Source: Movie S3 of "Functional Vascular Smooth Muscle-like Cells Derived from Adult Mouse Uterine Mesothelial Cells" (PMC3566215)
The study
The authors detach mesothelial cells from the surface of adult mouse uterine cords with trypsin, culture them in a smooth muscle differentiation medium (serum, EGF, hydrocortisone), and test which markers and functions the cells have afterwards.

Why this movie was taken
It is one of a series in which different vasoactive agonists are added to the cultured cells; here 10 µM oxytocin. Cells grown for 15 days in the medium were aggregated into spheroids about 200-300 µm across, pooled in the centre of a well and left 24 h to spread partly and form a multilayered culture. Single panel, phase contrast on an inverted microscope, greyscale, no fluorescent marker, stage area warmed to about 37°C. By the methods, one image every 20 s for 20 min, with agonist added after 5 min of recording; the printed clock runs from 0 to 20 min. Scale bar 200 µm. The paper does not label individual structures in the field.

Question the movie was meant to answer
Does the culture change in shape or position after oxytocin is added, and if so when, where and how much?

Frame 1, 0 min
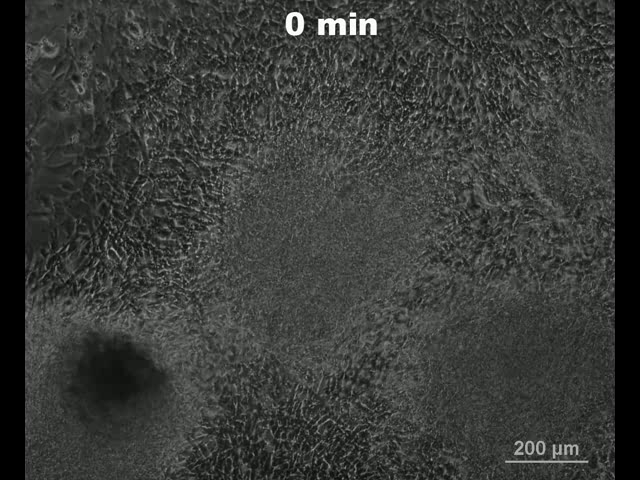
These mesothelial cells, stripped from the uterine surface and kept 15 days in smooth muscle medium, are being tested for a working contractile response. In uterine muscle, oxytocin binds a Gq-coupled receptor, and phospholipase C then makes IP3, which releases stored calcium. Calcium entry adds to this, calmodulin activates myosin light chain kinase, and myosin pulls on actin, while Rho kinase sustains tension by restraining the phosphatase. Whether these cells carry enough receptor and contractile machinery to do this is the question. Because they adhere to one another and to the plastic, shortening should show as the sheet being drawn inward wherever cell tension beats adhesion.

At 0 min, five minutes before agonist, the culture is at its baseline. One spheroid, at the lower left, still has a compact core roughly 230 µm across, thick enough to block most of the light. The broad, fine-grained, blurred areas in the centre and lower right are probably spheroids that have flattened into multilayers. Between them, elongated cells form a dense, continuous mat, thinning to well-spread single cells at the upper left. The tissue is therefore mechanically linked across the field, but a single frame cannot reveal its resting tension or any spontaneous movement.

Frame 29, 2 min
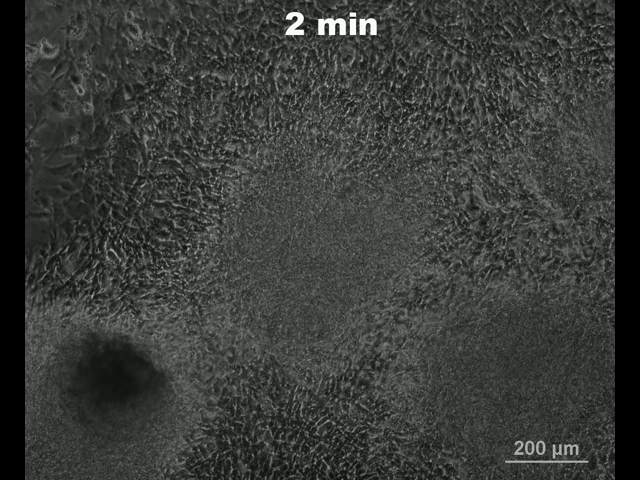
The culture is mechanically steady before agonist: over these two minutes its tension and its attachments appear balanced, with no spontaneous contraction large enough to see. The compact spheroid core keeps essentially the same size and outline, the flattened multilayers keep their borders, and individual elongated cells in the mat between them, along with the spread cells at its thin edge, can be matched one for one in the same places.

This does not mean the cells are slack. Spread, adherent cells usually carry resting actomyosin tension, and here it is probably balanced by adhesions to the plastic and to neighbouring cells; a small, even rise in tension could also go unseen. Uterine muscle can contract rhythmically without agonist, but no such cycle shows in this short window. Slow spreading of the spheroids may continue, but too slowly to register here. With three minutes still to go before oxytocin, this stability gives a useful reference for any later inward movement.

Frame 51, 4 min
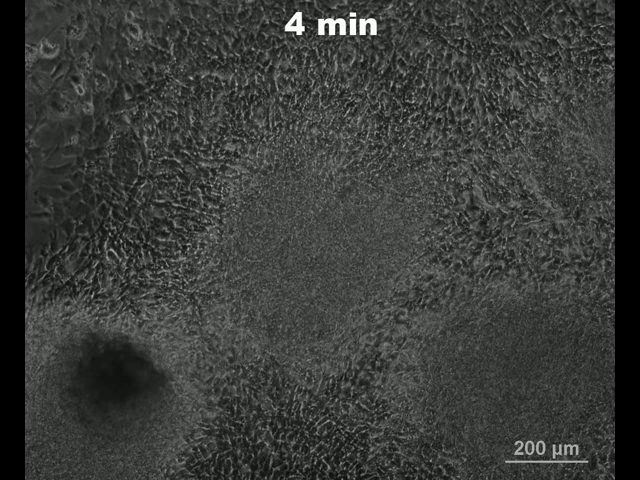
The culture stays mechanically quiet up to the last minute before oxytocin: the dark spheroid core keeps its outline, the flattened multilayers keep their borders, and the elongated cells at the junction between the multilayers hold their positions and spacing.

The baseline now covers about four minutes, which strengthens the case against regular, coordinated spontaneous contraction. Isolated mouse uterine muscle often contracts every minute or few, so a comparable rhythm strong enough to move this sheet should probably have shown by now. These cells may lack the pacemaking and electrical coupling that drive such rhythms, or any activity may be too weak or unsynchronised to overcome adhesion to the plastic; phase contrast cannot separate these, and it does not report calcium or myosin phosphorylation. Movements of only a few micrometres could also be missed. Warming and imaging alone have not visibly moved the tissue.

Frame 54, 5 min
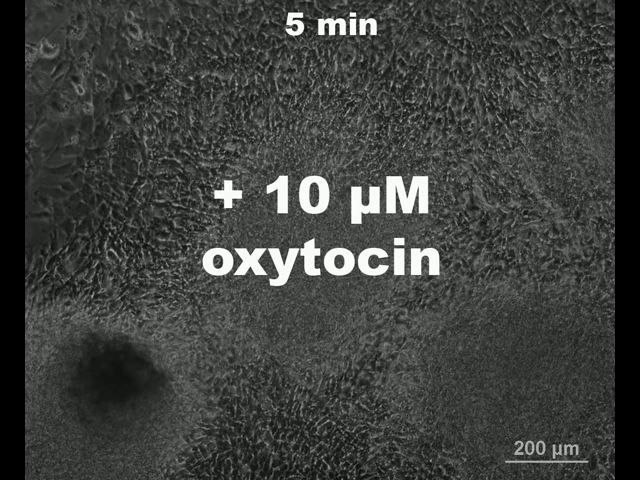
Oxytocin is introduced at this point, and the culture has not yet responded: the spheroid core keeps its outline, and the elongated cells between the multilayers and the spread cells at the thin edge stay in register with their 4 min positions. The caption hides part of the central multilayer, so small movement there cannot be excluded.

The lack of response says little yet, because the hormone may only just have reached the well. It must mix through the medium and penetrate the multilayers before the deeper cells meet it. In uterine muscle, calcium rises within seconds of receptor binding and shortening follows over seconds to a minute or so. At 10 µM, far above the receptor's nanomolar affinity, receptor number and downstream machinery should limit any response more than dose; so much peptide could also act on related vasopressin V1a receptors. With the tissue unshifted at addition, the five-minute baseline remains a valid reference for what follows.

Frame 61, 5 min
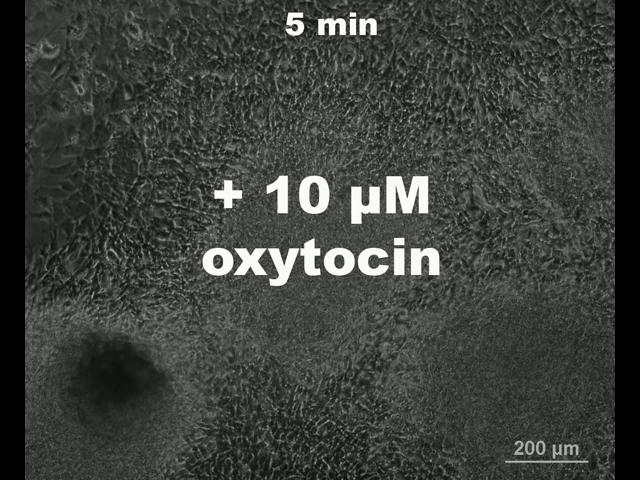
The culture remains mechanically quiet as recording continues behind the caption, probably some 40 s after the announced addition although the clock still rounds to 5 min. The spheroid core, the spread cells at the thin edge and the elongated cells around the multilayers have shifted by well under a micrometre since the last baseline image, and neighbouring cells have not drawn together.

This stillness is therefore a real, if early, observation. The caption marks when oxytocin was announced, not when it reached the cells: it must be dispensed, mix through the medium and enter the multilayers. In uterine muscle, calcium rises within seconds of receptor binding, so if the hormone has already arrived, any rise in myosin tension is still being held by adhesions to the plastic and to neighbours, or has not begun. The tissue under the caption cannot be judged here.

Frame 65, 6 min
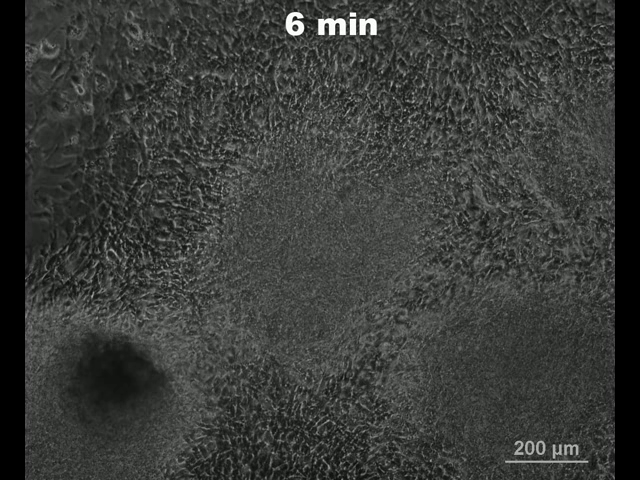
The culture has not visibly shortened about a minute after the announced addition of oxytocin. The elongated cells wedged between the central and right-hand multilayers keep their positions and spacing, the spheroid core keeps its outline, and the spread cells at the thin edge are not dragged inward. The central multilayer, now uncovered, shows no obvious puckering or tearing, and the cells around it have moved less than a micrometre since baseline.

In uterine muscle, calcium and myosin light chain phosphorylation rise within seconds, so a strong contraction should probably have begun to displace cells if the hormone reached them at 5 min. That is uncertain: the peptide may be mixing slowly or reaching deep cells late, or tension may be building against adhesions without yet moving them. Low receptor number or weak coupling to myosin would look the same, so a slower, Rho kinase-dependent response also remains possible.

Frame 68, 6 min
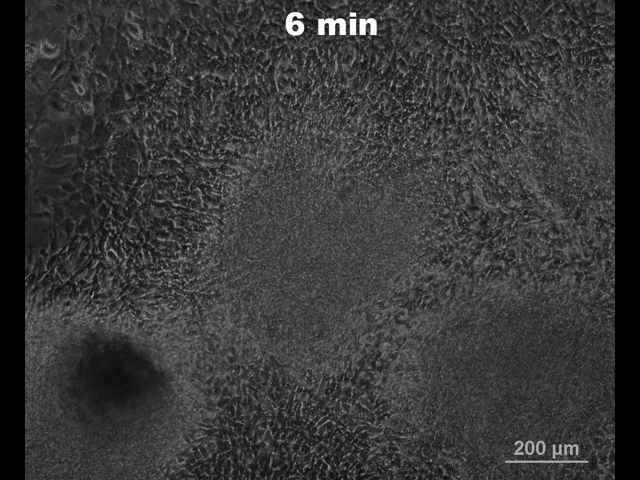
The culture still shows no contraction in this new image, taken about 20 s after the last. At the thin edge, the spread cells and the bright, rounded cell among them keep their places. The elongated cells running toward the central multilayer also keep their spacing, with no sustained pull toward it, and the spheroid core is not measurably smaller.

The whole field dims slightly and abruptly here, which probably means the medium has just been disturbed, so the hormone may be reaching the cells only about now. If so, the quiet minute since the caption says little about the tissue's own delay. Receptor signalling and calcium release would be invisible here, and myosin could be raising tension nearly isometrically while adhesions to the plastic hold the cells in place. A contraction should probably appear as coordinated, persistent movement of neighbouring cells toward the multilayers, rather than isolated changes in single cells.

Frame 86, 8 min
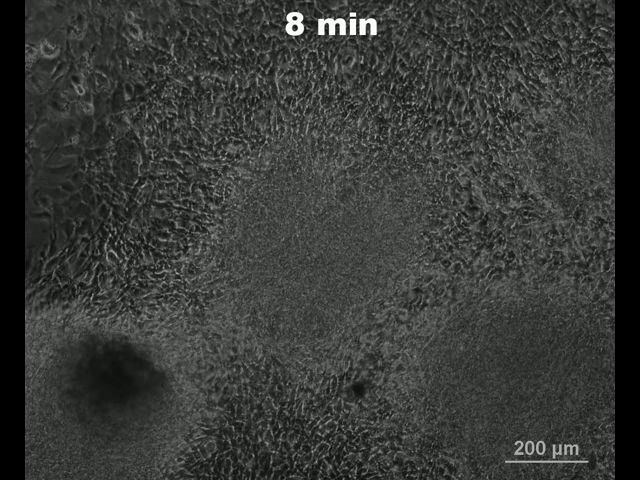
The culture now contracts in a coordinated way: between 6 and 8 min the mats of elongated cells begin moving toward the thick multicellular areas. Cells on the far side of the central multilayer, away from the band shared with the right-hand one, advance about 4-5 µm toward it, cells on its flanks 2-3 µm, and the mat beside the compact spheroid about 6 µm toward that spheroid. Neighbours move together and in one direction, starting within about 20 s of the previous image, while the spread cells at the thin edge shift less than 1 µm, which excludes stage drift.

Convergence on the multilayers is what linked, shortening cells should produce. The thick areas probably act as hubs because they hold the most cells and adhere least per cell. The field loses only about 0.5% of its area, so adhesion still carries most of the load. The spheroid core keeps its size. The rapid onset fits calcium-driven myosin activation, though calcium is not reported here. The compact dark body that appears abruptly is probably settled material, not condensed tissue.

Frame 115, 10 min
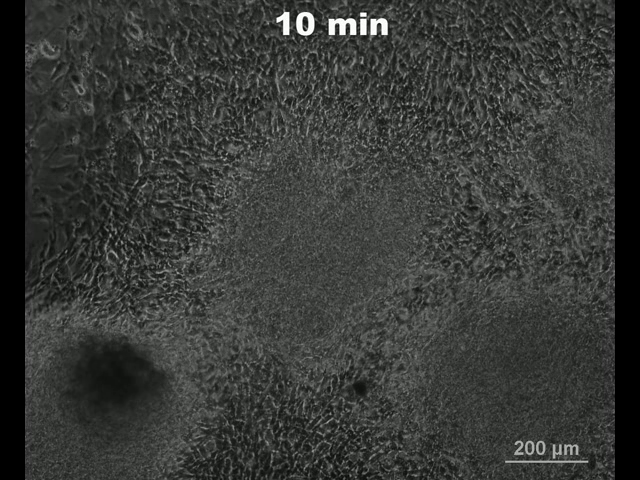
The culture keeps contracting toward its multilayers, but more slowly. Over these two to three minutes the mat beyond the central multilayer reaches a total inward displacement of about 6 µm, and the mat beside the spheroid about 9-10 µm, in the same directions as before. The field has now lost about 0.8% of its area, over half of that before 8 min. The spread cells at the thin edge hold within about 1 µm, and the spheroid core keeps its size.

A quick start that then slows is expected when raised myosin tension works against adhesions and compressed neighbours: the sheet shortens until passive resistance balances it. Fading activation would also slow it, and phase contrast cannot tell these apart. Cell crawling is a poor explanation, because many neighbouring cells move together and started at once. Toward the spheroid, the mat moves away from a thinly covered patch, where elongated cells are drawn into narrow shapes, so tension is probably concentrating on their attachments.

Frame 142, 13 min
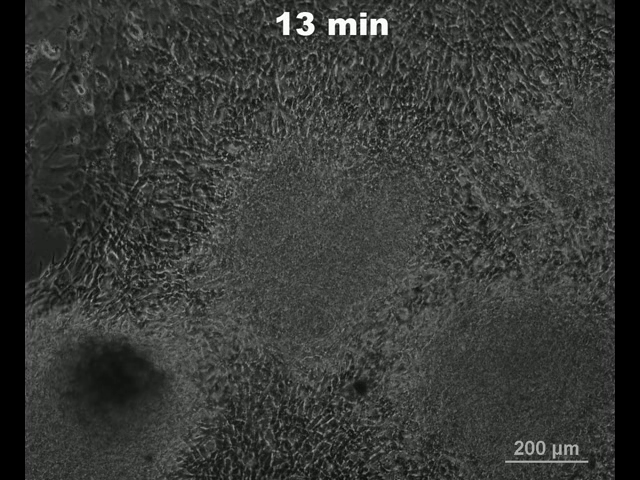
The contracting culture now tears free at its weakest point, six to eight minutes after the announced addition. While convergence on the central multilayer continues to slow, the margin of the mat beside the spheroid speeds up after about 11 to 12 min, and the mat there reaches about 20 µm from its starting place. Cells along this margin are first stretched into thin, pointed extensions beside a widening smooth gap; these then let go within about 20 s, leaving a jagged edge and a clearing roughly 100 µm across. The thin layer on the opposite side also withdraws a little toward the spread cells, so the break recoils both ways.

This order suggests that tension raised several minutes earlier stretched the attachments until they failed, and that the sheet, losing its anchors, then moved faster under the same load. Myosin is the likely source of the force, but signalling is not visible, and gradual weakening of adhesions would help. The bodies of the spread cells hold, and the spheroid core keeps its size.

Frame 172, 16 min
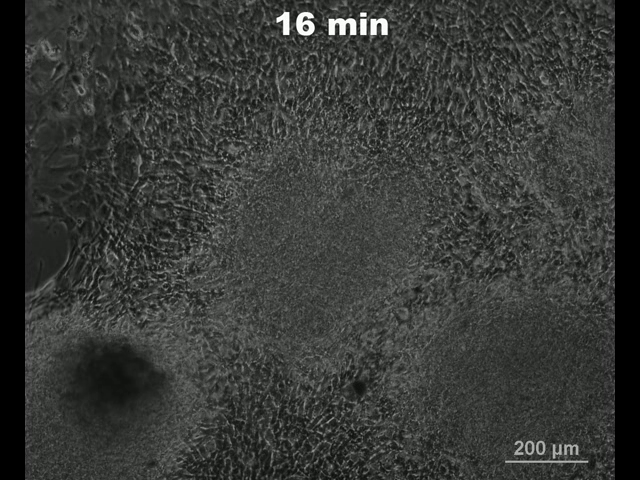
The torn margin now settles into a smooth, taut arc. Early in this interval the last pointed extensions shorten or release, and the edge draws a further few tens of micrometres toward the nearby spheroid, carrying the mat behind it about 10 µm. Movement then slows markedly, leaving the elongated cells lined up along a concave border and one or two thin strands, probably remnants of broken attachments, in the gap.

This shape is what a sheet under tension takes when it is held only at separate anchors: once point attachments fail, the free edge bows inward until its tension balances the remaining adhesions. The border cells may share this load through linked actomyosin bundles, but phase contrast cannot show that. The edge does not spring back, and the mat around the central multilayer also keeps its inward displacement, where no attachments have visibly broken. Tension is therefore probably sustained rather than a brief twitch. The spread cells barely move and the spheroid core does not shrink.

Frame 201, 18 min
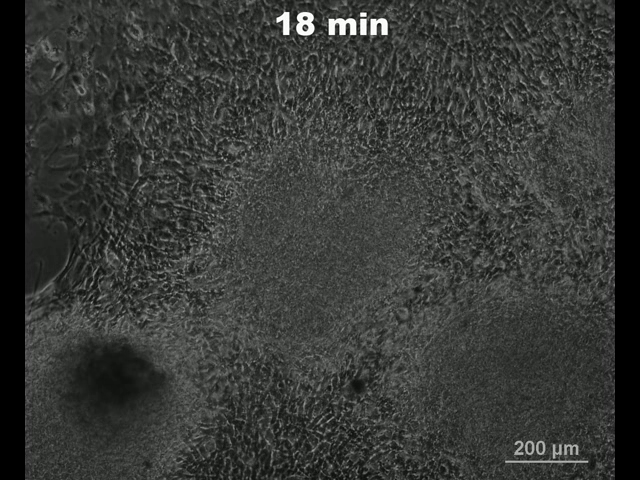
The contracted culture holds its new shape about 13 minutes after the announced addition of oxytocin, with no visible relaxation. The concave margin and the elongated cells lined up along it can be matched throughout the interval, creeping at most a few micrometres further inward, and the mat around the central multilayer stays drawn in. The gap remains open with a thin strand still in it, and the spread cells above, the spheroid core and the multilayers keep their places.

The tissue has therefore probably reached a balance between cell tension and resistance. Around the gap, stillness alone cannot prove continuing tension, because cells whose attachments have broken would need to spread again even if their force fell. The intact mat is a better test: it has stayed attached, so a loss of tension should let it recoil outward at least partly, and it does not. Continuing myosin activity, perhaps sustained through Rho kinase, would explain this, although rearranged contacts could also lock in the shortening.

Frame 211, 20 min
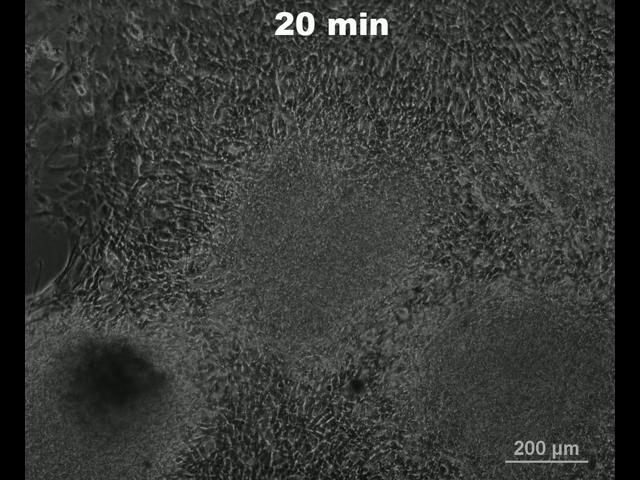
The contracted culture stays in mechanical balance to the end of the recording, 15 minutes after the announced addition. The concave margin moves no more than a micrometre or two, the cells lined up along it keep their places, and the gap remains open. The mat around the central multilayer stays drawn in, and the spread cells and the spheroid core do not visibly shift.

Over the whole movie, the culture was steady for five minutes of baseline and remained so to just past 6 min. It then converged on its central multilayer and spheroid, fast at first and half complete by about 8 min, to a sustained loss of roughly 1% of area. Six to eight minutes after the caption, a thin free margin tore, its edge withdrawing some 80-95 µm while the mat behind it moved a little over 30 µm in all. This fits sustained myosin-driven tension largely restrained by adhesion. Nonpregnant mouse uterine strips instead answer oxytocin with more phasic contraction (PMC8709448); no such rhythm appears here. The timing and coordination favour oxytocin as the trigger, but no receptor-blocked control is shown in this movie.

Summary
Uterine mesothelial cells kept 15 days in smooth muscle medium form a linked culture: a compact spheroid, flattened multilayers and mats of elongated cells, thinning to spread single cells. Shape depends on the balance between actomyosin tension and adhesion to plastic and neighbours. In uterine muscle, oxytocin raises this tension through Gq, calcium and myosin light chain kinase, with Rho kinase sustaining it (in human myometrium a Rho kinase inhibitor reduces oxytocin contractions without a matching change in calcium, cited in PMC3520837). None of these signals is visible here.

The culture held steady from 0 to just past 6 min. Then the mats began to move together toward the central multilayer and the spheroid, fast at first and more slowly after 8 min. Between about 11 and 13 min a thin margin beside the spheroid stretched into pointed extensions and tore. By 16 min the torn edge was a smooth arc, and the whole culture held its contracted shape to 20 min. The tissue probably pulled against its adhesions until the weakest failed, then reached a new balance.

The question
Yes, the culture contracts after oxytocin. Movement starts between about 6:20 and 6:40 on the clock and is half complete by about 8 min. Mats around the central multilayer are drawn in by about 5 µm on average and 9-10 µm at most on its far side, and the field loses about 1% of its area. The largest change is at the mat margin near the left edge, above the spheroid: the mat moves a little over 30 µm and the torn edge 80-95 µm, mostly from 11 to 16 min. The field cuts off the gap. The spheroid core does not shrink and the spread cells stay within about 1-2 µm. In two other recordings of the paper, endothelin-1 after receptor block and angiotensin II, the same measurement finds no contraction, so adding liquid and imaging do not by themselves explain it. No oxytocin receptor block is available.

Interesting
First, the delay may be mostly delivery. The field dims abruptly at 6:20, whereas a similar brightness step comes at 5:00 to 5:20 in the paper's other recordings examined, and cells move in the next image. The tissue may therefore respond within tens of seconds. Confidence is moderate; a dye added with the hormone would test it.

Second, general contraction came minutes before the tear, and the margin sped up as its attachments yielded. Adhesion probably decides where force becomes large movement. I am confident of the sequence, moderately of the cause. Traction force microscopy, or cutting the mat before and after oxytocin, would test this.

Third, the receptor is open. Vasopressin contracted another culture faster and about twice as much, and oxytocin and vasopressin receptors bind each other's hormones (PMC6331439), so 10 µM oxytocin might act through V1a. Fields differ, so confidence is low. Selective antagonists and dose curves would decide.

Fourth, contraction was sustained, without rhythm, unlike the phasic activity of nonpregnant mouse uterine strips (PMC8709448). This may suit the vascular smooth muscle-like identity the authors give these cells, or reflect missing pacemaking and coupling. Longer recordings on soft gels with calcium imaging, Rho kinase inhibition and washout could tell.

